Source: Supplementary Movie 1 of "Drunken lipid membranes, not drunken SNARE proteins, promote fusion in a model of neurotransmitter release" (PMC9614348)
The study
The authors use a cell-free model of neurotransmitter release, built from purified SNARE proteins and lipids, to test whether ethanol and methanol act on vesicle fusion and, if so, through the proteins or the lipid membranes.

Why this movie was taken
It is an example recording from the single-vesicle fusion assay, here with 0.4% v/v (68 mM) ethanol. Artificial vesicles (POPC and cholesterol) carrying synaptobrevin-2 and 1 mol% of the fluorescent lipid Cy5-DOPE were injected over an unlabelled flat bilayer on quartz containing syntaxin-1a and dodecylated SNAP-25. There are no cells. Single greyscale panel; brightness reports Cy5-labelled lipid. TIRF illumination (640 nm, penetration depth about 100 nm) shows only fluorescence near the flat membrane. A vesicle counts as docked when its position essentially stops changing. The assay records a frame every 20 ms, 3,000 frames per movie; the frame interval of this file is not stated. No clock or scale bar is visible in the frames supplied.

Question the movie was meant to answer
What do individual labelled vesicles do when they reach the SNARE-containing membrane in 0.4% ethanol?

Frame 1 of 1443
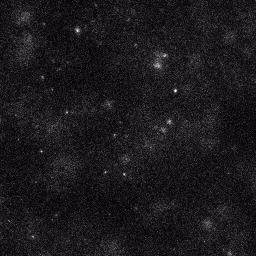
Synaptobrevin-2 on the artificial vesicles stands in for the synaptic vesicle SNARE, while syntaxin-1a and SNAP-25 in the flat bilayer stand in for the presynaptic membrane, with dodecyl chains anchoring SNAP-25 in place of its natural palmitates. From other work, these proteins zipper into a four-helix bundle from their membrane-distal ends toward the membranes, holding a vesicle in place and then pulling the bilayers together until they merge. Because Cy5-DOPE sits in the vesicle membrane, lipid merging should let it flow into the unlabelled bilayer and spread as a widening, fading patch; a vesicle that only docks should stay compact. The background names no calcium sensor or other regulators, so an ethanol effect here would point to the SNAREs or the lipids, though one recording cannot separate them or show an effect without an ethanol-free control.

Labelled vesicles have already reached the membrane region: a sparse set of compact spots of differing brightness probably marks individual vesicles or small clusters at or very near the bilayer. Broader, dim patches could be vesicles drifting above the focal plane, lit by residual light, or lipid from earlier fusion. A single frame shows no motion, so neither docking nor fusion can be assigned yet.

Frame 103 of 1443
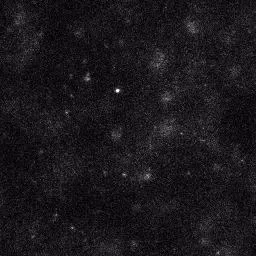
At least ten vesicles fuse with the SNARE-containing bilayer, passing their Cy5-DOPE into it. The clearest delayed one sits left of centre: it holds one position as a compact spot from frame 1 to 43, so it is docked, then jumps in brightness by 46 and widens into a dimmer patch. The brightening probably reflects lipid flattening into the stronger part of the evanescent field and the dyes turning as they enter the flat bilayer, effects known from similar assays (PMC5352703, PMC8631473). Bleaching would dim a vesicle without widening it, and undocking would leave no patch.

Delays differ between vesicles. One near centre appears at frame 10, is intense at 13 and is spreading by 22, and another on the right is first seen already intense at 25. The bright one right of centre at frame 1 is a faint, broad patch by about 20, while two small spots below centre stay compact and fixed throughout, docked but unfused. An intense spot at frame 103 was absent at 100, so it has just arrived.

Because the broad patches stay in place and several grew from compact spots, many are probably fusion-delivered lipid rather than drifting vesicles. They widen and dim steadily, as expected of lipid spreading by diffusion.

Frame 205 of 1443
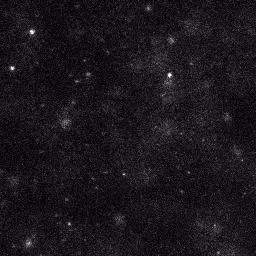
SNARE-driven fusion continues at scattered sites, with new vesicles replacing those that have merged. The intense vesicle of frame 103 is a broad, dim patch at the same site by frame 120, and almost gone by 205. The patch nearly doubles in width from frame 109 to 130 while its total signal holds, so its Cy5-DOPE has entered the bilayer and is diluting by lateral diffusion rather than bleaching.

Others repeat the sequence. Left of centre, a small spot at frame 154 is bright and wider at 171, then a fading patch. Spots near the top and lower left at 188 have spread by 205. The most intense spots may therefore be vesicles caught as they begin to fuse, so the three at frame 205 need not be simply new arrivals.

Two small vesicles below centre remain compact, perhaps with too few productive SNARE complexes. If the file keeps 20 ms frames, this interval lasts only 2 seconds, a pace compatible with ordinary lipid diffusion in supported bilayers.

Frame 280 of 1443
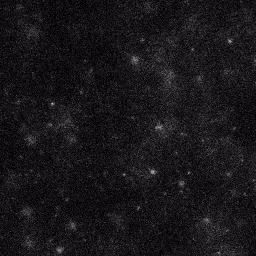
Vesicles near the membrane now separate by outcome: some fuse, while others only pass through. Of the three intense vesicles at frame 205, the upper-left and right-of-centre ones become broad patches at the same sites by frame 230, as expected when Cy5-DOPE enters the bilayer. The left-hand one is at that site only at frame 205, absent both at 202 and at 208, so it never docked and was probably a freely moving vesicle dipping into the evanescent field. Brightness alone therefore does not identify a docked vesicle; holding its site does.

Some delays are short. Left of centre, one vesicle is first seen already intense at 229 and is spreading by 243. Its neighbour arrives as a faint compact spot at 220, holds still, jumps in brightness at 232 and is a patch by 255. Productive SNARE zippering can thus follow arrival within a few frames, or about a dozen, in 0.4% ethanol.

The two small vesicles below centre still have not fused. Lipid spread alone cannot readily distinguish hemifusion from full pore opening.

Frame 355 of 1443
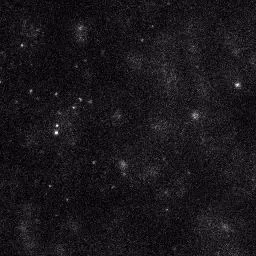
Individual vesicles run the docking-to-fusion sequence at different speeds, even side by side. Below centre, a vesicle docks by frame 316 beside one of the long-docked pair and stays compact to 334. It jumps in brightness at 337 and is a patch by 355, so its Cy5-DOPE has entered the bilayer. Its neighbour remains compact, so a nearby fusion need not trigger it; perhaps it lacks enough productive SNARE complexes, or the membrane beneath it differs.

Other vesicles go faster. One near centre, absent at 298, is intense at 301 and already a patch by 317. Vesicles in the upper and lower left do likewise, at 301 and 316, and by 355 a second patch has formed beside the upper one, so earlier lipid delivery does not prevent another fusion there.

Docking also continues: a vesicle left of centre has stayed compact in place from 304 to 355, and at 355 a brighter one appears beside it. Several other small spots there were absent a few frames earlier, so they have not yet held a site long enough to count as docked.

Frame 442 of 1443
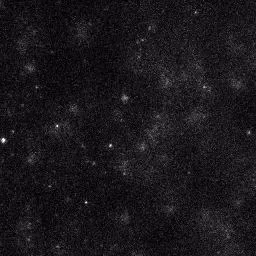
The SNAREs keep producing both near-immediate and delayed fusion. Of the two neighbouring vesicles left of centre at frame 355, the newer, brighter one has passed its Cy5-DOPE into the bilayer by frame 369, leaving a patch that fades by 442. The older one stays compact throughout, right beside that spreading lipid. This second such pair supports fusion being set vesicle by vesicle, probably by how many SNARE complexes engage.

A vesicle just up and right of them, docked since 322, holds its site for about 90 frames, then brightens at 415–418 and becomes a patch by 427, so a long wait need not mean a vesicle is incompetent. Others are fast: one near the centre, absent at 413, is intense at 427 and spreading by 442.

Most of the small spots left of centre at 355 are gone by 358 or have shifted, so they were vesicles passing through the evanescent field rather than docked ones. One of them does stay and leaves a small faint patch from about 361. A vesicle in the lower left third stays docked from about 370 onward.

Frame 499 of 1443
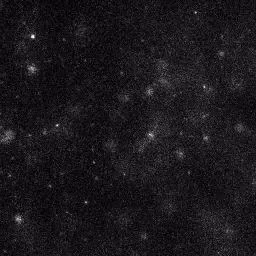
Fusion is frequent in this interval, with about a dozen vesicles passing Cy5-DOPE into the bilayer, mostly within a few frames of appearing. At the left edge, an intense vesicle is spreading by frame 451 beside a compact neighbour, which brightens at 454–461 and widens by 471 until their patches overlap. That close timing could reflect shared local conditions, but with so many fusions it may be chance. In the upper left, a vesicle lands on an older patch by 471 and has spread by 489, again showing that delivered lipid does not block another fusion.

Other vesicles resist. The long-docked one left of centre and the docked one in the lower left third both hold their sites as compact spots through every view. Their brightness wavers and declines slowly without widening, which fits gradual Cy5 bleaching of unfused vesicles. A bright spot above the left-edge pair wanders between about 433 and 457 and leaves no lipid, so it never docked. The intense upper-left vesicle at 499 has no outcome yet.

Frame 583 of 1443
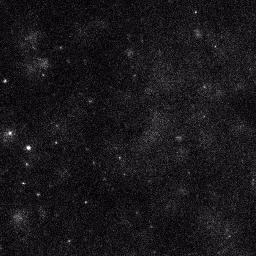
The SNAREs keep driving fast fusion, while some docked vesicles still hold out. The intense upper-left vesicle at frame 499 is a patch by 513, so it fused. Near the top, near the centre and in the lower left, vesicles intense or compact at 527 have spread by 541. Another lands beside the upper-left lipid at 535, is intense by 538 and widens over 555–569. Older patches near the centre fade as their Cy5-DOPE dilutes.

At the left edge, a vesicle docks on earlier fusion-delivered lipid at about 511 and stays compact through 583. Such lipid permits docking without ensuring rapid fusion; slow or incomplete SNARE zippering may explain the delay.

The long-docked vesicle left of centre and the one in the lower left third remain compact at their sites. Their brightness fluctuates from view to view around a smooth, slow decline, as expected from bleaching while docked, with no sign of fusion. Several small spots at 513–527 shift between views and vanish without patches, so they were passing vesicles that did not dock. The intense left-side arrivals at 583 have no outcome yet.

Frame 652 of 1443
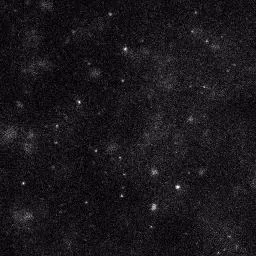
The SNAREs keep producing prompt fusions, while several docked vesicles remain unfused. Of the intense left-side vesicles at frame 583, two have begun passing Cy5-DOPE into the bilayer by 595. One of them had waited at the left edge for about 75 frames, so zippering can complete after a long stall. The third, above them, shifts position between 565 and 583 and is gone by 589 without a patch, so it was moving near the membrane and never docked.

Beside those fresh patches, a vesicle appears by 592, stays compact to 610, is brighter at 613, and becomes a fading patch from 629. This is a docking delay of about 20 frames, with the brightening expected as merging carries dye deeper into the evanescent field. Vesicles near the centre and in the upper left go from intense to spreading within about a dozen frames, and one in the lower left, compact on older lipid at 625 and intense at 628, spreads by 652.

Two compact vesicles left of centre and the pair below centre still hold their sites, probably lacking productive zippering. A vesicle near the top, docked since about 592, has brightened at 652; whether it is starting to fuse is not yet clear.

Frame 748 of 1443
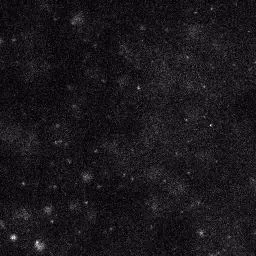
The SNAREs keep driving both prompt and delayed fusion, and vesicles can wait tens of frames before passing Cy5-DOPE into the bilayer. The brightened vesicle near the top at frame 652 is a dim patch by 668, so it was indeed fusing. One in the upper centre, compact in place from 646 to 700, brightens at 703, widens by 716 and leaves a fading patch. In the lower left, a vesicle docks at about 673, holds its site for some 50 frames and brightens only at 727. Others are faster: one near the top is first intense at 670 and spreading by 700, and another in the lower right begins spreading between 732 and 748.

Brightness still does not guarantee merging: two upper-left vesicles at 667 are absent one view later, without patches, so they were passing rather than docked. A bright upper-right vesicle at 667 does fuse, leaving a faint patch from about 676. Several compact vesicles left of centre and in the lower left hold their sites, perhaps with zippering stalled. At the lower left edge, a vesicle first seen compact at 736 jumps in brightness at 739 and is intense at 748, so it has probably begun to merge.

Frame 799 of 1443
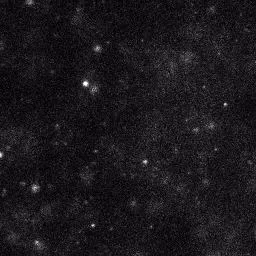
The SNAREs complete at least eight fusions here, most within a few frames of the vesicle appearing. The intense vesicle at the lower left edge at frame 748 widens from 757 into a fading patch, so it fused. On the right, a small vesicle docks at 730, stays compact to 748, is intense at the same site by 751 and spreading by 765–773. This is the expected order if merging carries Cy5-DOPE deeper into the evanescent field before it diffuses away; the dyes' turn into the plane of the flat bilayer can add to the brightening, whereas relief of self-quenching should add little at 1 mol% dye (PMC8631473). Vesicles in the upper left and lower centre follow similar courses.

In the lower left, a vesicle appears by 772, jumps in brightness at 778 and spreads from 791. Its long-docked neighbour remains compact at its site beside that spreading lipid, so it has not fused. The docked group left of centre still holds, and a vesicle in the lower left third has stayed compact since 757. A spot beside the upper-left fusion is seen in a single view at 772 and leaves no patch, so it did not dock. Several intense vesicles at 799 have no outcome yet.

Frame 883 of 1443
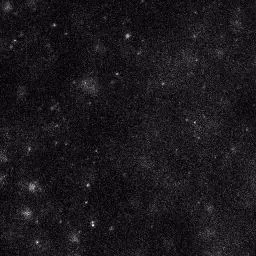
The SNAREs keep producing prompt fusions, at least a dozen here. The intense upper-left vesicle at frame 799 widens from 813 and merges with its neighbour's patch, while those at the left edge and near the centre also spread by 813. New vesicles in the upper right and lower right go from compact or intense at 808–814 to patches by 827, and three in the upper-left corner and lower left follow from 835–856.

In the lower left, the long-docked vesicle stays compact to 829, then turns broad and dim at 832–841, so it probably passed its Cy5-DOPE into the bilayer only after about 250 frames at its site. Another vesicle is intense on the adjacent older lipid at 869 and spreading by 883.

Others remain docked, including the bright one in the lower left third, which has a second vesicle against it at 883. Proximity to fusion again does not compel fusion, consistent with zippering being limited at each vesicle. The new intense vesicle in the upper centre has no outcome yet.

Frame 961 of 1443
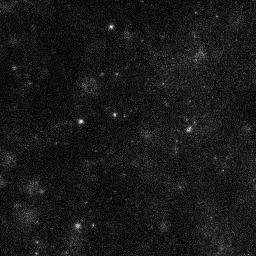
The SNAREs complete about ten more fusions, mostly within a few frames of a vesicle appearing. The intense upper-centre vesicle at frame 883 dims from 896 and leaves a broad patch, so it fused. Vesicles at the left edge, in the upper right and in the lower right are intense by 907–913, and all are widening by 922. The left-edge vesicle landed where earlier Cy5-DOPE still lingered.

The bright docked vesicle in the lower left third has its companion only at 883, and no patch follows, so the companion was passing rather than docked. Another vesicle lies nearby, compact at 949 and wider and intense at 961, apparently starting to fuse, while the long-docked one stays compact.

Fusion-delivered lipid does not all disperse alike. The lower-left patches broaden and dim, whereas the upper-left patch fades with little further widening after about 870, perhaps because bilayer defects confine it or its dilute edge falls below detection. Four intense vesicles, from the upper centre to right of centre, have no outcome yet; the upper-centre one held its site dimly from 949 to 958 before jumping in brightness at 961, the usual prelude to spreading.

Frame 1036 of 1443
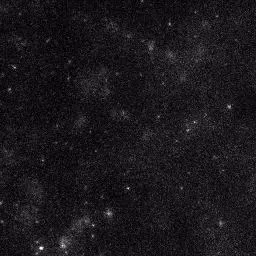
The SNAREs drive at least ten fusions here, and all four intense vesicles of frame 961 seem to have passed Cy5-DOPE into the bilayer. The upper-centre one widens gradually through 986, while the one left of centre is already dimmer by 973. The right-of-centre lipid disperses to leave two compact spots, probably docked vesicles that its glow had partly masked.

In the lower left third, the vesicle suspected of fusing at 961 is a patch by 973. Two more are intense beside it at 986 and spreading by 999, and another is compact at 1012–1015, brighter at 1018 and wider by 1023. The long-docked vesicle next to them still has not fused, so even repeated lipid delivery nearby does not trigger it.

The upper-left patch looks much broader by 1036, but other vesicles have fused at its margin since 961, one of them at 994, so this is added lipid as well as diffusion. A vesicle below these shifts between 982 and 985 and leaves no patch, so it was passing rather than docked. The intense vesicle near the lower-left corner at 1036 has no outcome yet.

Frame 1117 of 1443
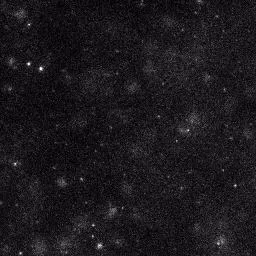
The SNAREs complete about twenty fusions here, the busiest interval so far, still mixing prompt and delayed merging. The intense vesicle near the lower-left corner at frame 1036 widens from 1049 into a patch, so it fused, as do the compact ones below centre and near the right edge. In the upper left, a faint vesicle held at its site since 1006 brightens at 1045 and spreads by 1063, as expected when merging carries Cy5-DOPE deeper into the evanescent field. Several others, such as one in the lower left intense at 1090, spread by the next view.

Delays remain individual. Two upper-left vesicles stay compact from about 1042 and 1060 through 1117, the first beside a fresh patch, and the long-docked lower-left vesicle persists, probably lacking productive zippering. Right of centre, the lower of the two compact spots unmasked earlier also outlasts a neighbour's fusion between 1090 and 1103.

An intense vesicle left of centre at 1063 is absent at 1060 and 1066 and leaves no patch, so it was passing through the evanescent field and never docked. A new upper-left arrival at 1117 has no outcome yet.

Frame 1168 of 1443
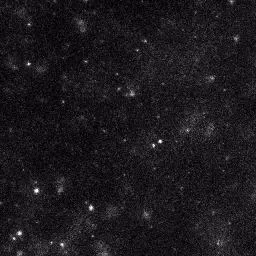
The SNAREs complete at least ten fusions here, mostly prompt. The new upper-left vesicle of frame 1117 widens from 1134 into a patch, so it passed its Cy5-DOPE into the bilayer, yet its compact neighbour stays docked throughout, as does the other long-waiting vesicle above.

Fusions also repeat side by side. Near the top, a vesicle intense at 1132 is spreading by 1143, and a second fuses against that lipid by 1159–1168. In the lower left, a vesicle intense at the margin of an older patch at 1151 spreads by 1159. Delivered lipid evidently leaves usable SNAREs close by. Single vesicles in the lower centre and on the right follow the same course.

The vesicle docked in the lower left third since 757 loses about half its brightness between 1150 and 1159 and briefly looks broad, but a dimmer compact spot remains. That drop is too abrupt for its slow bleaching; partial lipid transfer, or the loss of one of two overlapping vesicles, could explain it, and complete fusion does not. A left-edge vesicle shifts between 1111 and 1117, then disappears without a patch, so it was passing rather than docked. Several intense vesicles at 1168 have no outcome yet.

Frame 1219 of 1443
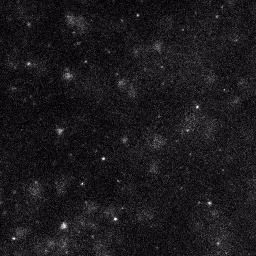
The SNAREs complete about ten fusions here, and most of the intense vesicles left open at frame 1168 pass their Cy5-DOPE into the bilayer. The adjacent pair near the centre becomes a shared patch by 1177–1185, while several lower-left vesicles widen by 1185. One compact neighbour in the lower-left corner remains docked throughout, so again a nearby fusion does not compel another.

Three vesicles, one in the upper left, one just above centre and one at left, show the fuller order: compact first, intense at the same site 3–6 frames later, then wider. This fits docking followed by merging that carries dye deeper into the evanescent field. Slower zippering probably holds back a faint vesicle just left of centre, which keeps its site from about 1162 to 1201, brightens at 1204 and widens only by 1211–1219.

Two small spots at left at 1185 leave no patches; one is present in a single view and the other comes and goes, so neither docked stably. Several compact vesicles at 1219 have no outcome yet.

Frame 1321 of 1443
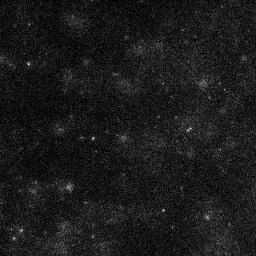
The SNAREs complete several more fusions here, at a slower pace, while the vesicles left open at frame 1219 split by outcome. The intense one in the lower centre is a patch by 1236, so it passed its Cy5-DOPE into the bilayer. Those left of centre and above it on the right are there for only one or two views around 1219–1222 and leave no patches, so they were passing rather than docked.

In the lower left, a vesicle shows the full order beside older lipid: compact and still from about 1273 to 1294, intense at the same site at 1297 and wider by 1321. Just left of centre, another docks at about 1258 where the slow vesicle fused earlier, brightens at 1273 and is spreading by 1287, so that patch of bilayer evidently still holds enough syntaxin-1a and SNAP-25 to fuse another vesicle.

Long-docked vesicles in the upper left and lower-left corner remain compact. The corner one gains a neighbour by 1291, and the one right of centre has a companion by about 1270; neither pair has fused by 1321. Several upper-left spots seen at 1253 leave no lipid, probably brief contacts.

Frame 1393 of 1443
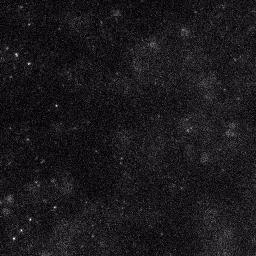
The SNAREs complete about eight fusions here, mostly prompt. A vesicle at the top holds dimly from 1345 before it brightens at 1357, and one in the upper right is intense at 1357 too; both are wider by 1369. In the upper centre, one intense at 1333 broadens from 1345, and another at 1369 becomes a patch by 1381 at the edge of lingering Cy5-DOPE. Near the lower left edge, two neighbours become intense within a few frames of each other, at 1360–1363, and both spread by 1381; shared local conditions or chance could explain this.

Slower merging also occurs: right of centre, a vesicle compact from 1315 to 1339 brightens at 1342, then widens and fades, showing delayed fusion.

The upper-left docked vesicle and lower-left corner pair remain compact throughout. The corner vesicle's neighbour has thus become long-docked too, probably held by SNARE complexes that have not zippered productively. Left of centre, one intense vesicle is present only at 1321 and another wanders from about 1327 to 1354; neither leaves a patch, so they were moving near the membrane rather than docked. Intense vesicles on the left at 1393 have no outcome yet.

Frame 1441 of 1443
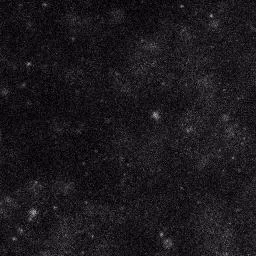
The SNAREs complete about five more fusions here, all within a few frames of a vesicle appearing. A lower-centre vesicle, absent at frame 1402, is intense at 1405 and widens from 1417 into a patch. Vesicles near the centre and in the lower left, intense by 1423–1426, are passing Cy5-DOPE into the bilayer by 1433–1441, and one in the upper right leaves a patch by 1425. The intense left-hand vesicles at 1393 shift by 1396 and are gone by 1399 without patches, so they were passing rather than docked.

The upper-left docked vesicle and the lower-left corner pair still hold their sites. They look slightly fainter at 1441 without leaving any patch, little beyond the usual variation between views of docked vesicles that are slowly bleaching.

Vesicles in 0.4% ethanol thus fuse promptly, fuse after a delay, stay docked, or pass near the membrane without docking. Fusion-competent SNAREs evidently remain to the end, probably with zippering setting each vesicle's delay. Whether ethanol changes these proportions needs the ethanol-free control.

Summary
Synaptobrevin-2 on each vesicle can pair with syntaxin-1a and SNAP-25 in the flat bilayer, holding the vesicle and, if zippering proceeds, merging the membranes. Cy5-DOPE reports merging when a compact vesicle brightens and widens into a fading patch. The frame interval is unknown; at 20 ms, 1,443 frames would last about 29 s.

Vesicles were already at the membrane at frame 1. The first clear prompt fusion runs from frame 10 to 22, and the first long-docked vesicle fuses at 43–46. Fusions recur to the end, roughly 200 in all, busiest over 1036–1117 with about twenty, and include one near the centre at 1423–1441. Most vesicles fuse almost on arrival: in 126 of 179 clear fusions the brightening came within 3 frames of the spot becoming visible, and in only 12 after more than 12 frames. Some wait much longer: one above the left-of-centre pair docks at 322 and brightens at 415–418, and one in the lower left holds from about 577 to 832. Some never visibly fuse; the right-hand vesicle of the pair below centre still leaves a dim spot at 1441. Others never dock: they shift between views, or appear in only one or two, and leave no lipid, as at 205.

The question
In 0.4% ethanol, individual vesicles fuse promptly, fuse after a delay, stay docked, or pass near the membrane without docking. The movie answers the descriptive question well in kind. Delayed fusion is clearest at frames 1–52, 646–716 and 1162–1219, prompt fusion at 298–317 and 904–922, and stable docking from 370 to 1441 in the lower left third. The bright spots that vanish without a patch were mobile visitors, not docked vesicles that bleached: stably docked vesicles lose half their brightness only over several hundred frames. No clear case of a docked vesicle detaching was found. Dim or very brief docking could still be missed. Lipid spread does not establish pore opening. The movie cannot show whether ethanol changes fusion, or whether it acts through proteins or lipids.

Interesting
1. Some docked vesicles resist fusion beside neighbours that fuse. One in the lower left third stays compact from 370 to 1441, fading slowly as bleaching would predict. A second, docked there since 757, loses about half its brightness at 1150–1159 but leaves a compact spot, so it did not fuse completely; partial lipid transfer or loss of one of two overlapping vesicles could explain it. Resisting vesicles may lack productive SNARE complexes; earlier work in POPC and cholesterol inferred about eight parallel reactions before fusion, plausibly SNARE complexes (PMC5352703). I am sure of the persistence, not the cause. Varying synaptobrevin-2 density, or adding soluble synaptobrevin fragment to block specific docking, would test this.

2. Vesicles fuse again on or beside lipid from earlier fusions, as at 461–489 and 1258–1287. Usable SNAREs probably remain or diffuse in, but chance landings could suffice. I am confident of the events, not of site preference. Mapping fusions against random positions and labelled syntaxin-1a would help.

3. Docked vesicles jump about threefold in brightness within 3 frames before their lipid spreads, as at 748–751. On average over 93 isolated fusions, the peak then halves in about 18 frames while the total stays nearly constant for about 24, so the patch fades by spreading, not bleaching. Dye moving deeper into the evanescent field and turning into the plane of the bilayer probably causes the jump; dequenching should add little at 1 mol% dye (PMC8631473). I am moderately sure of this cause. Faster imaging with a vesicle-content dye, varied penetration depth and controlled polarization could separate approach, hemifusion and pore opening.

